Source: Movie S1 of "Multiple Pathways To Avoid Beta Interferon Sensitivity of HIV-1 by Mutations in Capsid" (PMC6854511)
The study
The authors compare HIV-1 with different capsid protein mutations, in human Jurkat T cells with or without interferon-beta, and use live imaging to follow individual viral particles.

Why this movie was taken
It is an example of single-particle tracking. From the text the virus is probably the RGDA/Q112D capsid mutant (H87R, A88G, P90D, P93A, Q112D), pseudotyped with VSV-G; the file does not state this, nor whether interferon was added. Green (iGFP) is free GFP packaged in the virion, partly trapped inside the viral core; its intensity reports whether the particle or core still holds its contents. Red (tdTomato-Vpr) marks the particle for tracking. Right: projected wide-field fluorescence over bright-field cells (grey), with a clock; the cyan circle appears to mark the tracked particle. Upper left: intensity of both signals in that particle. Lower left: particle close-ups (mixed, iGFP, tdTomato-Vpr). The clock runs from 12 min to 1 h 07 min, about 5 min per frame; the graph axis says hours, but its values match minutes. No scale bar.

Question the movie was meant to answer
How do the green and red signals of one viral particle behave over time, and when does any change occur?

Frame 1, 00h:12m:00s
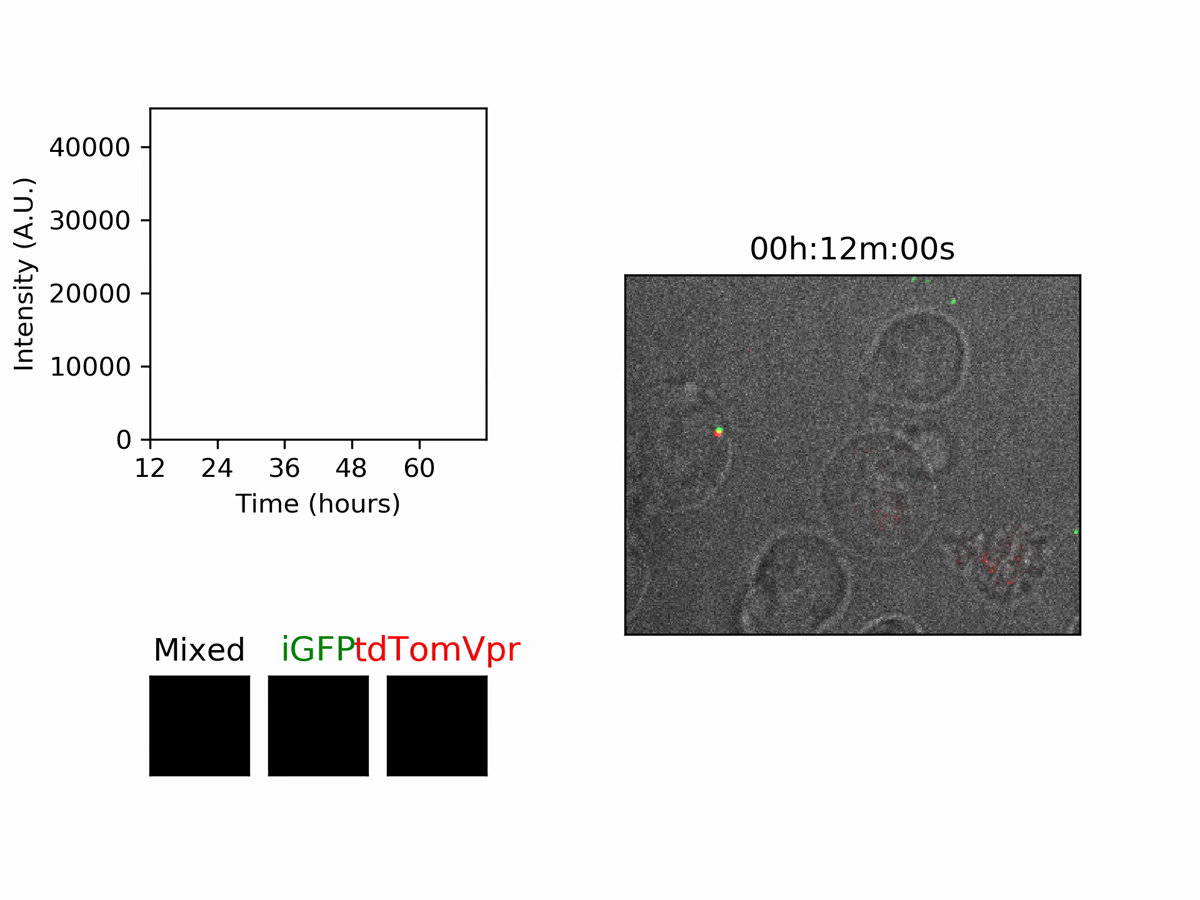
Jurkat T cells, seen as rounded outlines in bright field, are meeting single HIV-1 particles, and the question is how long a particle and its capsid core hold their contents. The capsid is a cone-shaped protein shell around the viral RNA and reverse transcriptase; capsid mutations and interferon-induced host factors can alter its stability. If the particle carries VSV-G, as is probable, the cell should take it up by endocytosis, and endosome acidification would trigger fusion.

In other work with this reporter, iGFP falls in two steps: GFP outside the core escapes at fusion, and the trapped remainder escapes when the core loses integrity. tdTomato-Vpr partly stays with the core, so it can keep the particle traceable after iGFP drops.

At 12 min, a particle carrying both markers lies at or just inside the margin of one cell, so it still contains GFP. This projected view cannot tell surface-bound from endocytosed. The slight offset between the markers may reflect motion between exposures or channel misalignment, or two neighbouring particles. A few iGFP puncta without evident Vpr lie away from the cells, probably unbound virions. Diffuse signal in the Vpr channel over a granular, irregular cell is probably autofluorescence, perhaps from a dying cell. No intensity has been plotted yet, so neither step can be judged.

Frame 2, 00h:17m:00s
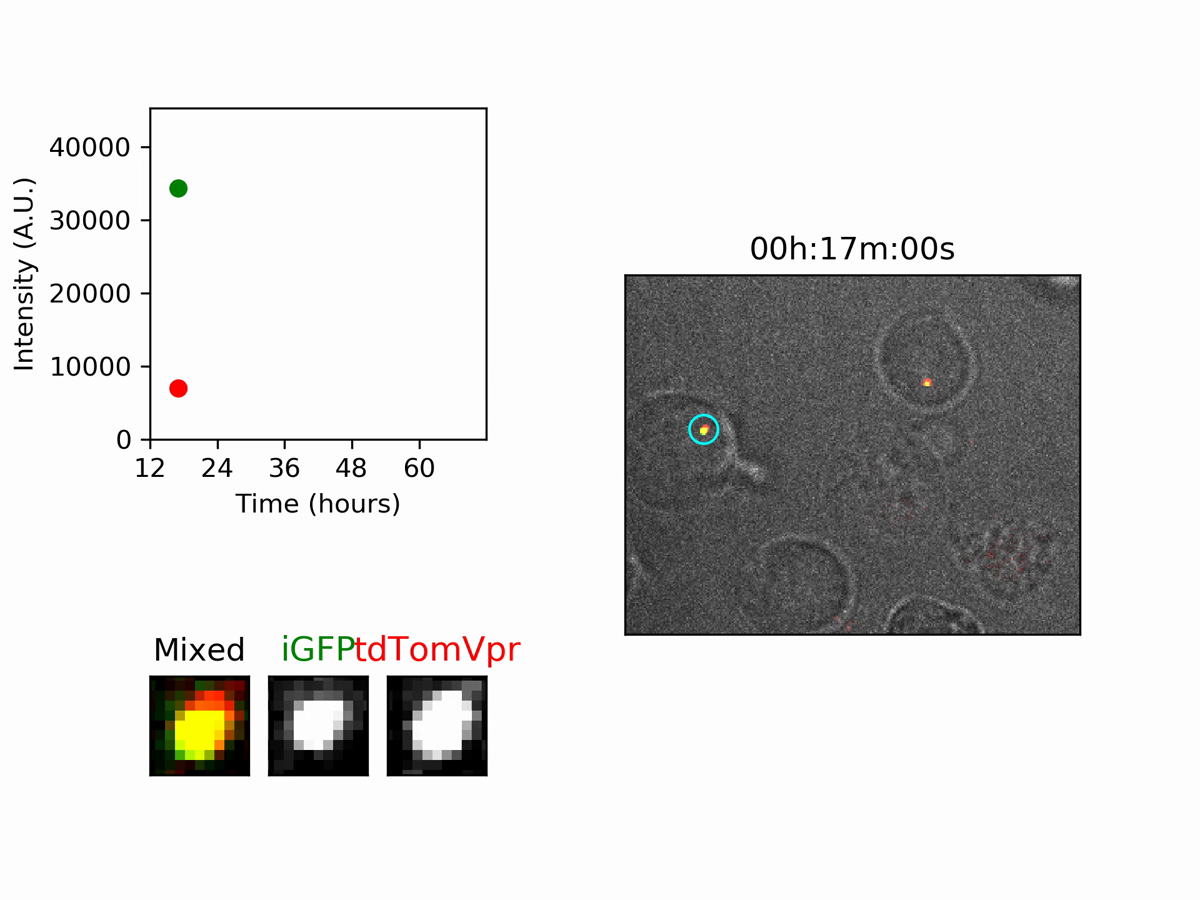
The tracked virion still holds a large GFP load at 17 min, so its contents have not been fully released. Its first plotted values are about 34,000 for iGFP and 7,000 for tdTomato-Vpr, on arbitrary scales that cannot be compared as molecule numbers. With no earlier value, an initial release of GFP from outside the core could already have happened unseen.

If this is the particle seen at 12 min, it now lies farther inside the cell's outline, as expected for endocytic uptake, but the cell has also changed shape and pushed out a protrusion, and a particle on its upper or lower surface would look the same. The Vpr signal is now offset on the opposite side of iGFP, which argues against fixed misalignment and favours motion between exposures or a close neighbour.

A second particle has appeared over another cell with relatively more Vpr signal; it may have packaged less GFP or already lost some. The iGFP-only puncta have gone, consistent with drifting free virions.

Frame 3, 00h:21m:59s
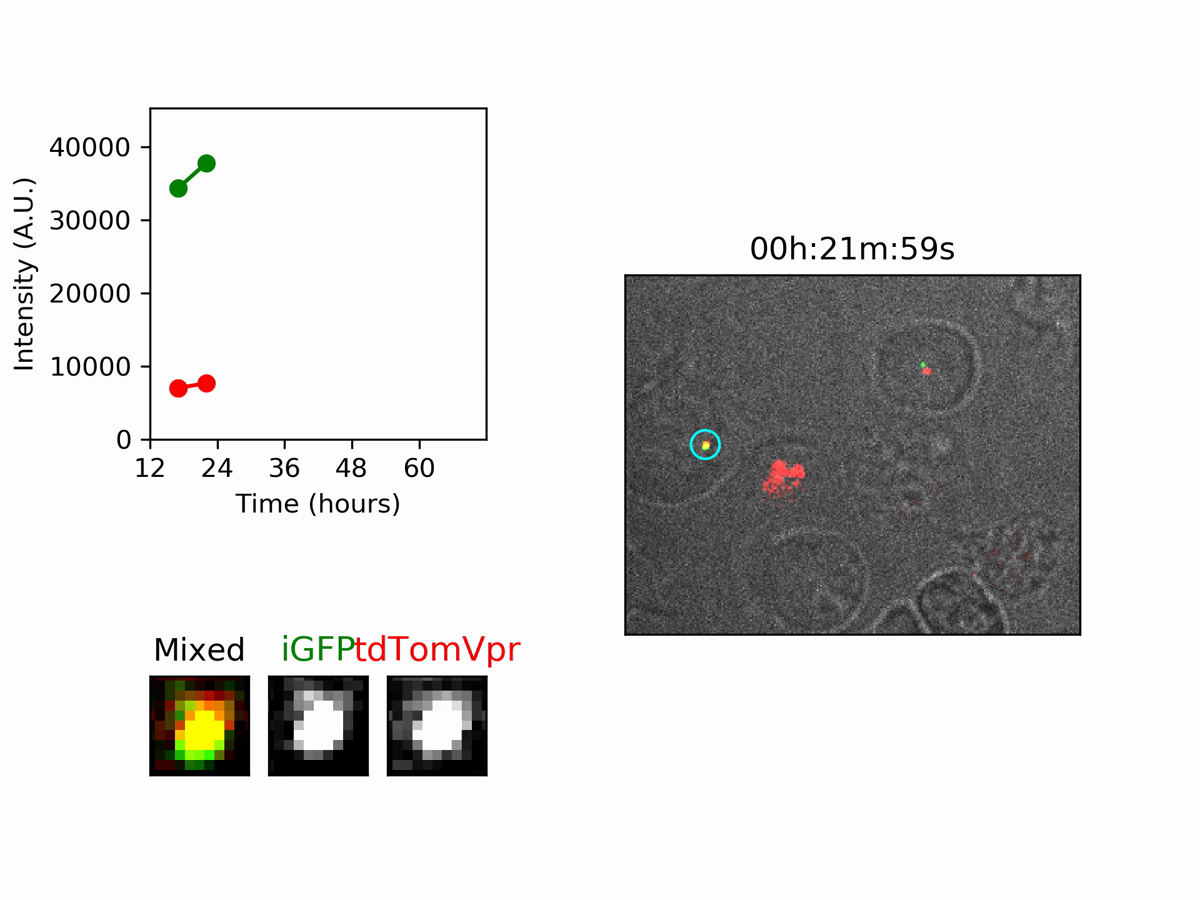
The tracked virion is still holding its GFP: iGFP reads about 38,000 and tdTomato-Vpr about 7,700, both roughly 10% higher than at 17 min. A virion cannot gain packaged protein after budding, and the iGFP-to-Vpr ratio is unchanged, so a small change in focus or measurement probably explains the rise. Neither fusion nor loss of core integrity shows between these two points, although a release before 17 min remains possible. The particle stays within the outline of its cell, whose protrusion is no longer visible; whether the virion is in an endosome is still unresolved.

Over the second cell, separate iGFP and Vpr spots now lie side by side, so my suggestion that this particle was GFP-poor is weakened; it may have moved between exposures, or there may be two particles.

Broad, patchy signal in the Vpr channel beside the tracked cell is too large for a virion, and is probably an autofluorescent dying cell or debris that drifted in.

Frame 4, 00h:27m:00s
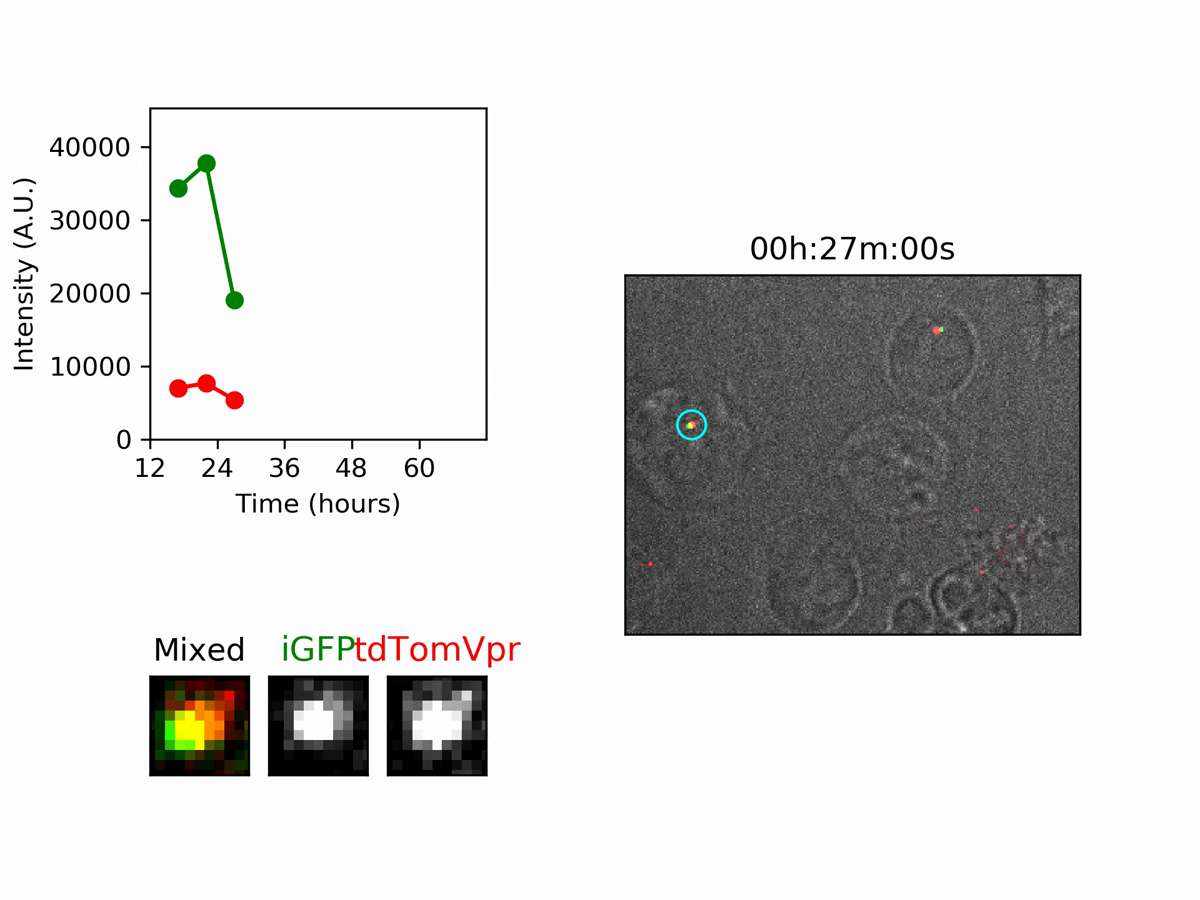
The tracked virion has lost about half its GFP signal since 22 min, the first large change in its contents. iGFP falls from about 38,000 to 19,000 and tdTomato-Vpr from about 7,700 to 5,300. The smaller Vpr fall does not prove that GFP dimmed selectively: in a companion movie of this study the Vpr reading levels off far above zero while its spot nearly vanishes, so these values probably include background and understate Vpr loss.

Membrane fusion is one explanation: GFP outside the core escapes into the cytosol while core-trapped GFP remains. It could also account for the Vpr fall, because in other cells tagged Vpr leaves the core over minutes to an hour after fusion (PMC4625717). A focus change or the departure of a neighbouring particle would likewise dim both. Endosomal acid should dim mainly GFP; in acidic secretory granules EGFP is about twofold dimmer while tdTomato is nearly unaffected (PMC4474633). Whether iGFP stays low will help separate these. The remaining signal gives no sign yet of complete core opening.

Over the second cell, iGFP and Vpr have swapped sides, again favouring motion between exposures or separate particles.

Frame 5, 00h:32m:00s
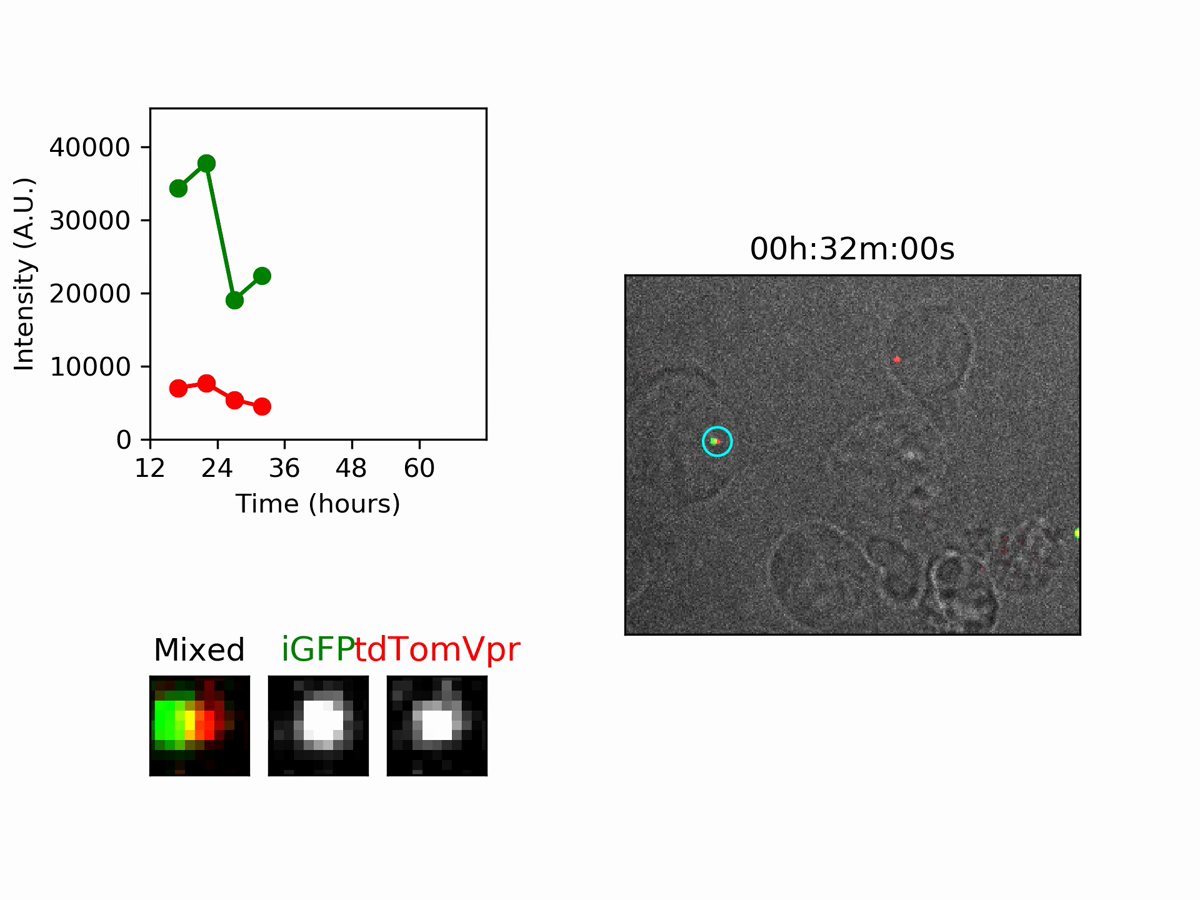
The tracked virion still holds a substantial GFP load at 32 min, so the drop before 27 min has not continued into complete loss. iGFP has edged up from about 19,000 to 22,000, a rise within the earlier fluctuation, while tdTomato-Vpr has slipped again to about 4,500. Both are now about 40% below their 22-min values, and the true Vpr loss is probably larger if the readout includes background.

Fusion before 27 min could explain this pattern: GFP from outside the core would be gone, the remaining iGFP would be trapped in a closed core, and Vpr would go on leaving the core, as it does after fusion in other cells (PMC4625717). A lasting focus change or the departure of a neighbouring particle would also lower both. Endosomal acid followed by neutralisation could add the small iGFP recovery, but would not explain the Vpr decline.

The particle now lies just inside the margin of its cell, which has rounded up. At the second cell's edge only Vpr is evident; its particle may have lost its GFP since 27 min, or this may be a different one.

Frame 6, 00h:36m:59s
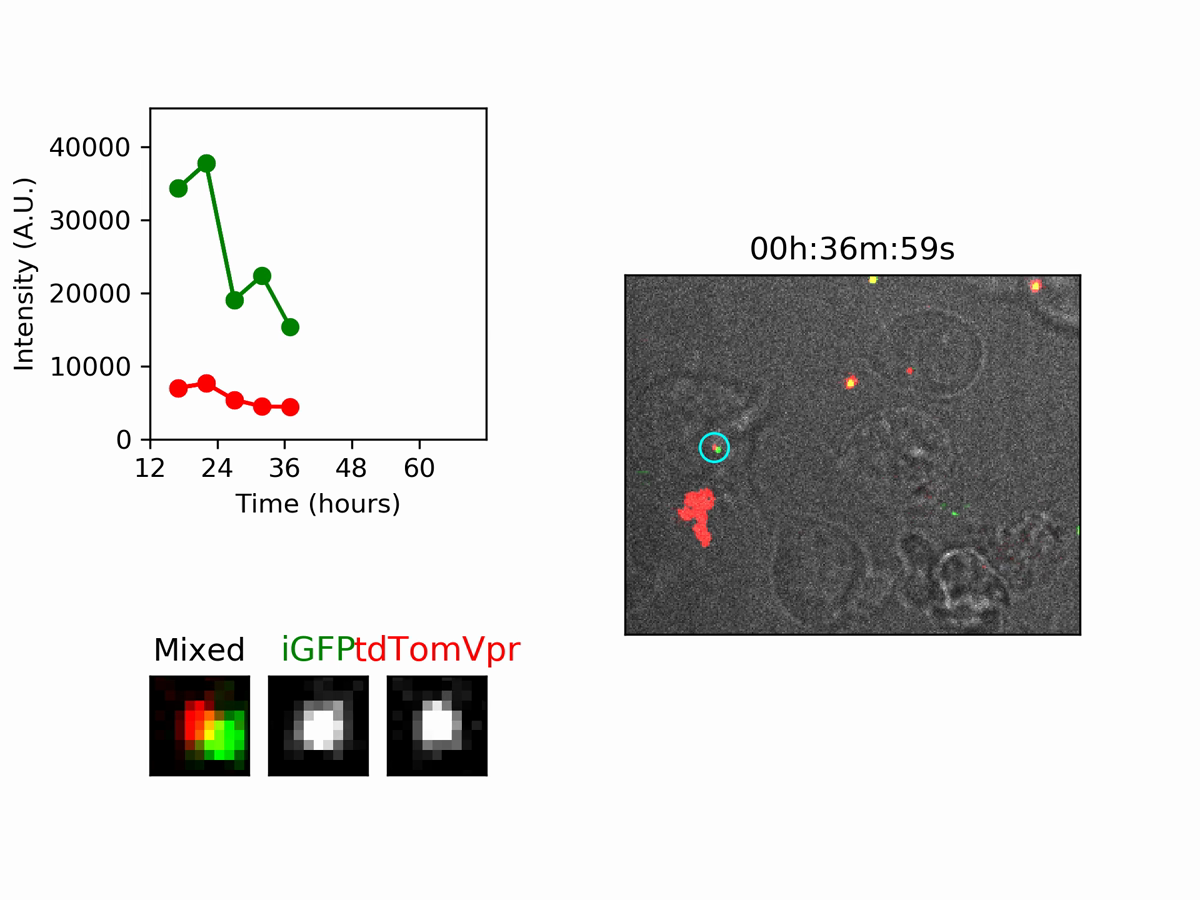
The tracked virion's iGFP falls again, from about 22,000 to 15,500, while tdTomato-Vpr holds near 4,400 and its spot is almost as large as before. Steady Vpr argues against simple focus loss in this interval and suggests that some GFP has dimmed by itself, although the fall is not much larger than the earlier scatter.

Since 22 min the particle has lost about 60% of its iGFP and at least 40% of its Vpr. Fusion, with GFP escaping from outside the core and Vpr then shed, fits, but endosomal acid could contribute to the iGFP fall. The virion has kept 40–60% of its peak iGFP for ten minutes, so the remaining signal gives no sign of complete core opening.

The host cell has become irregular and extended a protrusion again. Particles carrying both markers have appeared outside the second cell and at the field edge, probably newly drifted virions or clumps of them. A Vpr-dominant spot persists at the second cell's margin. The large Vpr-channel patch beside the tracked cell is probably debris or an aggregate.

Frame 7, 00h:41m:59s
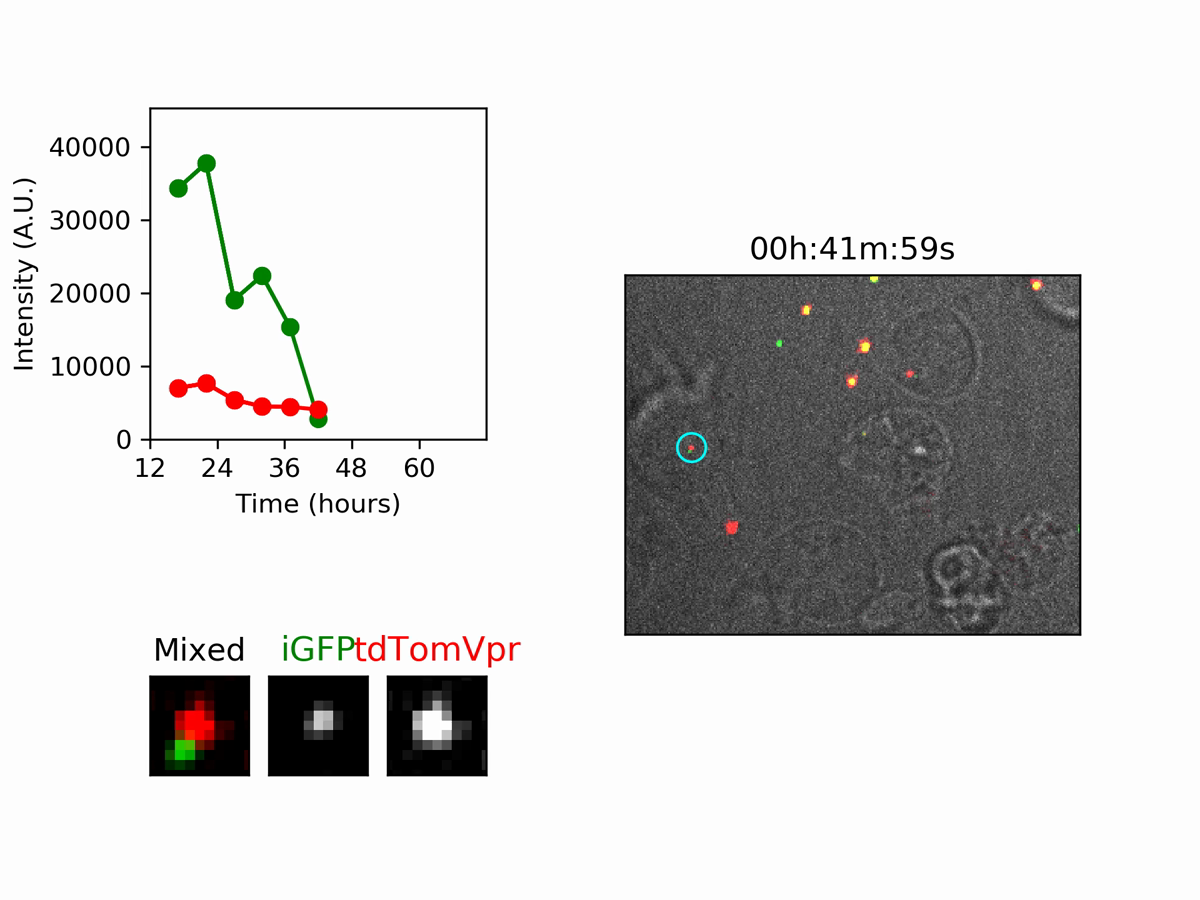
The tracked virion has lost most of its remaining GFP in one five-minute interval: iGFP falls from about 15,500 to 2,800, and its spot shrinks to a small dot, while the Vpr spot stays bright and slips only a little, from about 4,400 to 4,100. This is the clearest selective loss of GFP so far. Bleaching or focus loss is unlikely, because Vpr persists and particles already settled outside the second cell keep their iGFP over the same interval.

The remaining iGFP is about 7% of the 22-min value. In other work with this reporter, fusion releases most of the GFP and a smaller core-trapped share escapes later, when the core loses integrity (PMC5977268). Two readings fit. Fusion came by 27 min, a closed core held GFP for about ten minutes, and that core has now opened. Or fusion happened only now, with the residue in a closed core, and the earlier dimming had another cause. In companion movies of the same study about 16–35% of the starting iGFP survives the first drop, which makes 7% a small core-trapped share. A residue that holds steady would favour fusion now; prompt loss of it would fit either reading; recovery would point to acid.

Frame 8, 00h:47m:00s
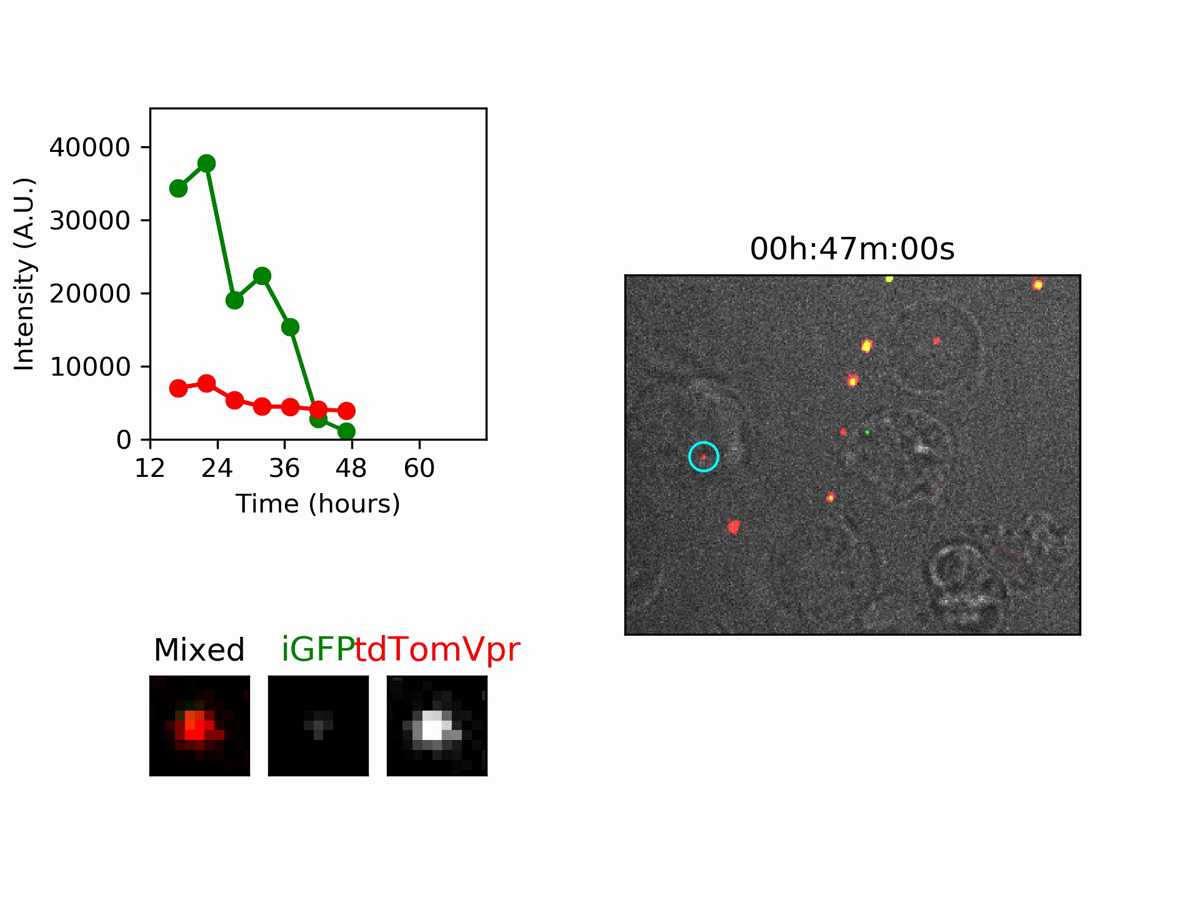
The tracked virion is now almost empty of GFP: iGFP falls from about 2,800 to 1,100, roughly 3% of its 22-min value, leaving only a faint trace over a Vpr spot that is still bright. The particle has therefore not been lost or gone out of focus, and other particles still bright in both markers argue against general bleaching.

The residue seen at 42 min has not held as a plateau. That fits a core that opened at 37–42 min after earlier fusion and is losing its last GFP, but fusion at 37–42 min followed quickly by core opening remains possible. No recovery has appeared, which weakens acid dimming but does not exclude it: with a pKa of about 6 for EGFP (PMC6032295), about 3% brightness would be expected near pH 4.5, as in a late, very acidic compartment. The Vpr reading near 3,900 has slipped slightly, and the spot with it. The persisting Vpr probably marks remaining viral material, but does not show that the capsid is intact.

